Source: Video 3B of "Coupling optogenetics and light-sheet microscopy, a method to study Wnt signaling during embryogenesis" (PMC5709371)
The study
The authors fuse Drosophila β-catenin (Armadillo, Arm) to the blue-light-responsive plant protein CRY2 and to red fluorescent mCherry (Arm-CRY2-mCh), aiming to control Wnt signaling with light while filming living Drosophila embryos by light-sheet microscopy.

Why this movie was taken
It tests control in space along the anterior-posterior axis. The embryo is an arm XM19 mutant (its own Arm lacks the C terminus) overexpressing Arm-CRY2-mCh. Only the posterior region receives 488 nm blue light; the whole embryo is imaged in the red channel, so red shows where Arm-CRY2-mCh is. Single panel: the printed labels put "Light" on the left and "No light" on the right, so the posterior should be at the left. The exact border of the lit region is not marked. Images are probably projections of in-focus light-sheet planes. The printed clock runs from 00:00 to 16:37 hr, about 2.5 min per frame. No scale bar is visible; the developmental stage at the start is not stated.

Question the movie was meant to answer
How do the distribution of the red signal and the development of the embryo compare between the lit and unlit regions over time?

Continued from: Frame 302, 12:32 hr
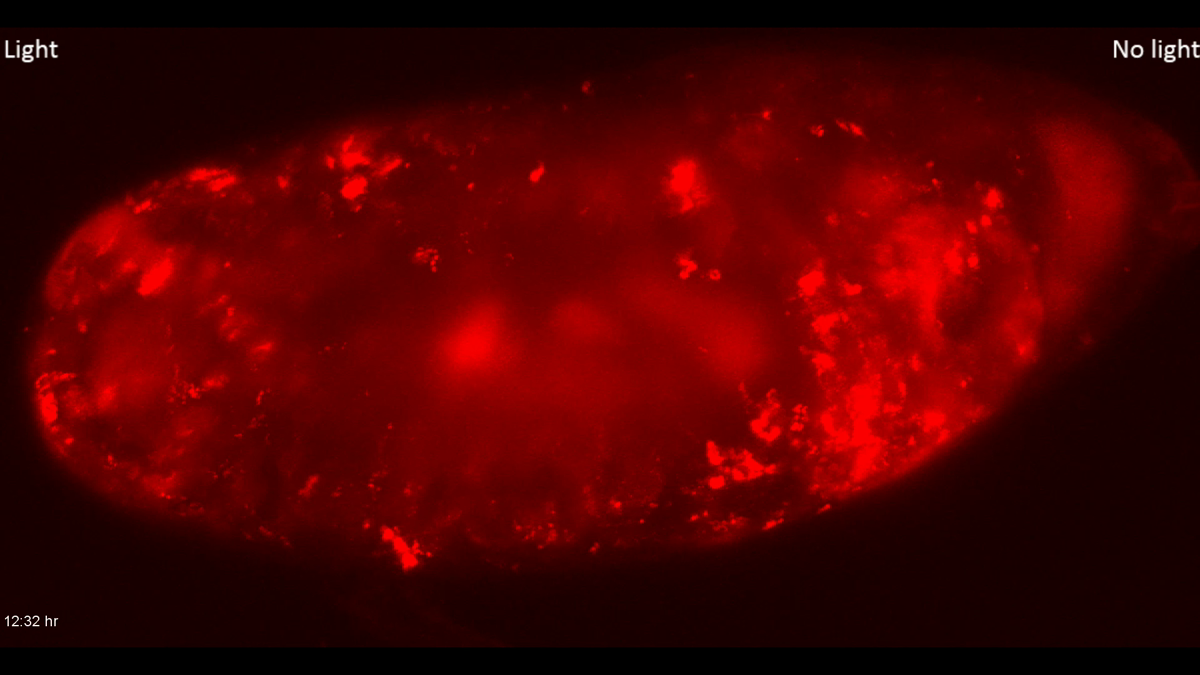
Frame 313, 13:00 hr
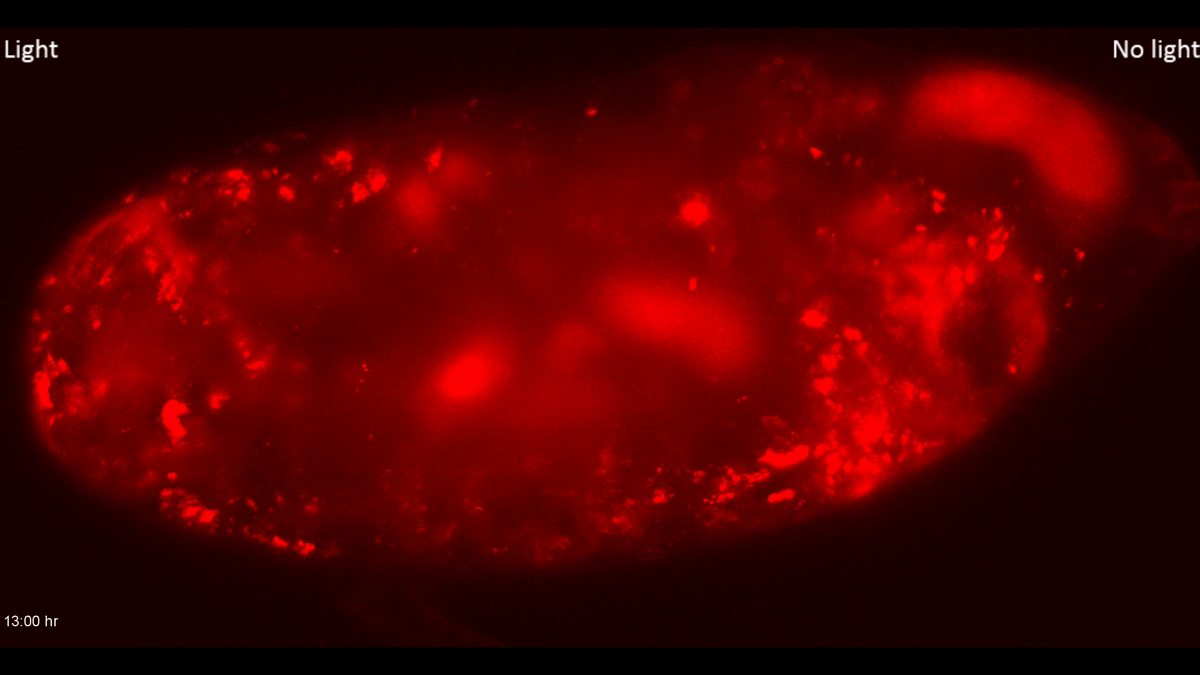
The embryo's trunk and gut stay in nearly one posture, while the smooth body ahead of the head moves independently. It curves over the dorsal front of the head from 12:37 to 12:52, gathers into a compact mass at the front by 12:57, then by 13:00 lies as a brighter, thick arc along the dorsal side. The Arm-CRY2-mCh-rich head tissue and dark cavity barely shift, so the body is deformable and loosely attached at most. Extruded yolk or cytoplasm, pushed through the space under the envelope, now fits better than the uninvoluted head tissue I kept open, though a tether out of view is possible.

The yolk-like interior keeps an oblique front lobe and a compact rear focus from 12:37 to 13:00. This persistence strengthens the case for midgut compartments, without showing true constrictions.

Muscle activity probably continues: strings of bodies appear and vanish in the posterior trunk between 12:42 and 12:55. The posterior ventral clump disperses after 12:37, whereas the anterior dorsal one stays put, probably anchored to tissue. Neither supports light-restricted clustering.

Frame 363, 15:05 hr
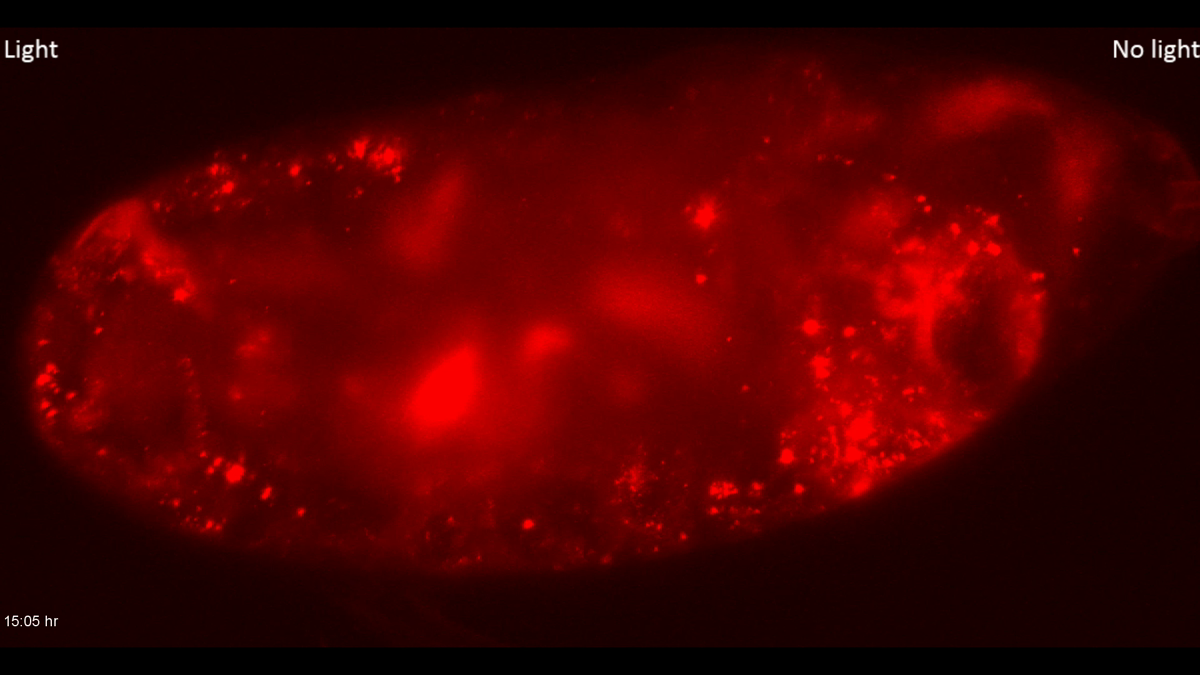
The embryo becomes much quieter, with the head holding nearly one posture and its dark cavity keeping the same outline throughout. Bodies along the ventral side are still streaked at 13:20 and partly at 13:42, but look round from about 14:02, as expected if muscle contractions weaken or become rarer. The quieting is gradual, taking roughly an hour, and affects lit posterior, trunk and unlit head alike. It comes about seven hours after movement began. In the authors' unlit embryo of the same genotype, movement continues for about ten hours after it starts and never settles to this degree. A normal pause is therefore less likely than exhaustion, light damage or declining viability, though that embryo was filmed at longer intervals and brief twitches may be missed here.

The yolk-like gut contents redistribute slowly: the rear focus enlarges and brightens, a smaller one beside it sharpens and the front lobe dims. Slow visceral squeezing could push yolk backward, although a small focus drift would look similar.

The smooth body ahead of the head thins and parts by 14:02, rejoins at 14:22, then is dim and split again by 14:45. This reversal argues against simple breakdown and favours a soft, fluid-like mass, or one moving through focus.

Arm-CRY2-mCh-rich bodies persist at both ends, so this less smeared view still shows no light-restricted clustering.

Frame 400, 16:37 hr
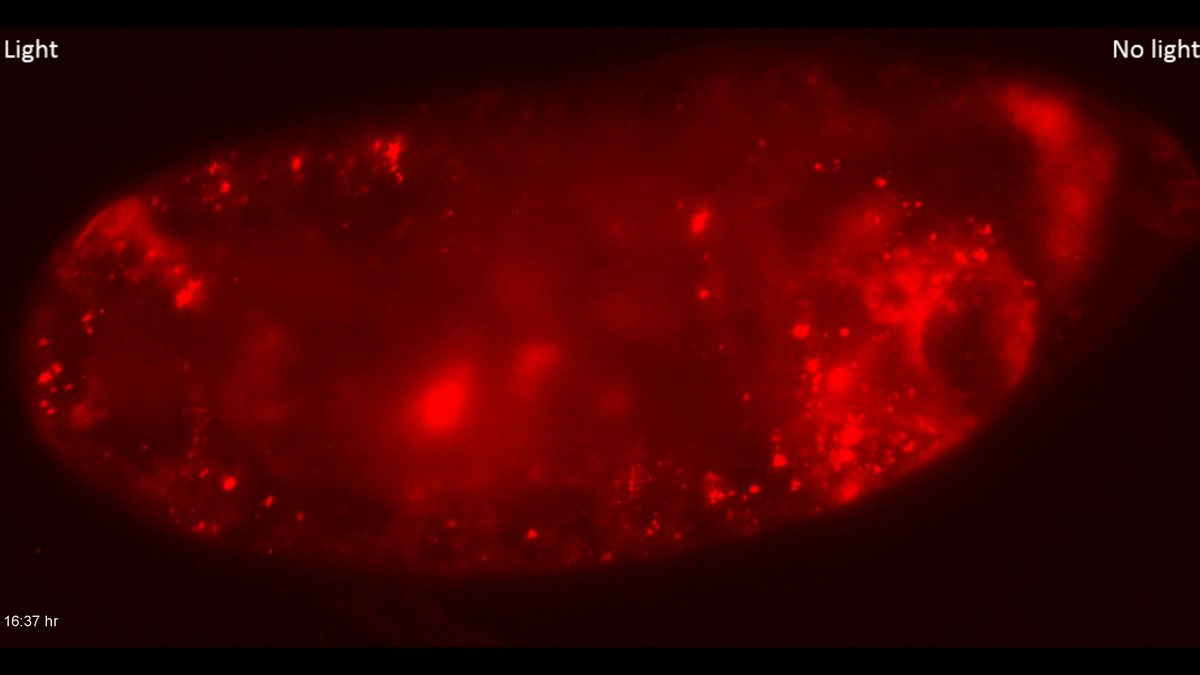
The embryo is now almost still, with the same head bodies recognisable in nearly the same arrangement around an unchanged dark cavity. Any remaining contractions must be weak or missed between frames. The authors' unlit embryo is still moving at a comparable time after movement starts, so lasting arrest or declining viability is likelier than a brief pause, though death is not shown.

The smooth mass ahead of the head still moves: it brightens and joins into a crescent by 15:35, parts at 15:50, rejoins by 16:07 and gathers at the front by 16:22. Such reshaping beside a still head supports extruded, fluid-like yolk or cytoplasm.

The yolk-like rear focus shrinks and dims, while the front lobe and dorsal streak fade without a matching gain elsewhere. This weakens my idea of yolk being squeezed backward. The front lobe loses about a quarter of its brightness and the rear focus about a sixth, but head tissue only about 4%, so uniform bleaching cannot explain it; loss of fluorescent material or focus drift fits better.

Arm-CRY2-mCh-rich bodies remain at both ends to the close. Late bodies like these also appear in the authors' unlit embryo, so they neither show nor exclude light-driven clustering, and without a target-gene or cuticle readout, local Wnt inhibition remains unproven.

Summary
Armadillo links cadherin to actin and, when Wnt stabilises it, activates target genes. In this arm XM19 embryo, Arm-CRY2-mCh should restore signaling, and blue light is meant to cluster and disable it. The germ band retracted from mid-length to about 28% of embryo length from the posterior pole within 30 minutes, then stalled there, while fine puncta formed mainly in the lit posterior. A dorsal Arm-rich band, probably amnioserosa, formed by 02:37, parted by 03:57 and slowly contracted to a compact mass by 05:00. Whether dorsal closure succeeded is unclear. Fine puncta gave way to coarse bodies at both ends, possibly dying cells, debris or macrophages. The embryo began to twitch at about 06:37 to 06:55 and later rolled and contracted in bouts, so muscle probably became active. The head showed a smooth ventral lobe by 09:47, which at 11:00 extended in front of the head; incomplete head involution is possible but unproven. Movement declined gradually after about 13:00, and by 16:37 the embryo was almost still while the smooth mass kept reshaping, suggesting arrest or declining viability.

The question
The movie answers partly. For distribution, there is an early light-dependent bias: puncta were equally rare at both ends at 00:00, but by 00:30 were ten times denser in the posterior and only about three times denser in the head, a four-fold difference. That speed matches the authors' movie in which whole-embryo light makes puncta within minutes. Tissue packing may exaggerate it. The excess shrank to about 2.5-fold by 01:10 and 1.5-fold by 02:55, and was gone by about 06:10. Coarse bodies then occupied both ends; the authors' unlit embryo also gains such bodies, so late brightness does not report light. For development, the halt of the germ band short of the pole fits the authors' report of incomplete retraction, but there is no unlit embryo in the same view, and the most obvious abnormal-looking anatomy is in the unlit head. Without a marked light border, target-gene reporter or cuticle, local Wnt inhibition itself remains untested.

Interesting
First, a smooth, deformable mass lies in front of the head from about 10:57 and still reshapes at 16:37 beside a still head. It could be extruded yolk or cytoplasm (moderate confidence), or uninvoluted head tissue. Membrane and yolk labels, with full image stacks, would distinguish them.

Second, coarse Arm-CRY2-mCh-rich bodies accumulate at both ends, and some lie beyond the head margin. Their presence in the authors' unlit embryo means blue light is not required. That some are shed debris is moderately likely; phagocytosis by macrophages is less certain. A caspase reporter and macrophage marker would test this, and a fusion lacking CRY2 would separate overexpression from clustering.

Third, strong movement gives way to near-stillness about seven hours after it began, whereas the unlit embryo keeps moving for about ten hours, until its view goes empty, probably by hatching. The decline is fairly certain, its cause is not: exhaustion, light damage, disturbed development or failing viability could all explain it, and one embryo of each kind proves little. Faster imaging with a muscle calcium reporter, more lit and unlit embryos, and hatching scores would help.

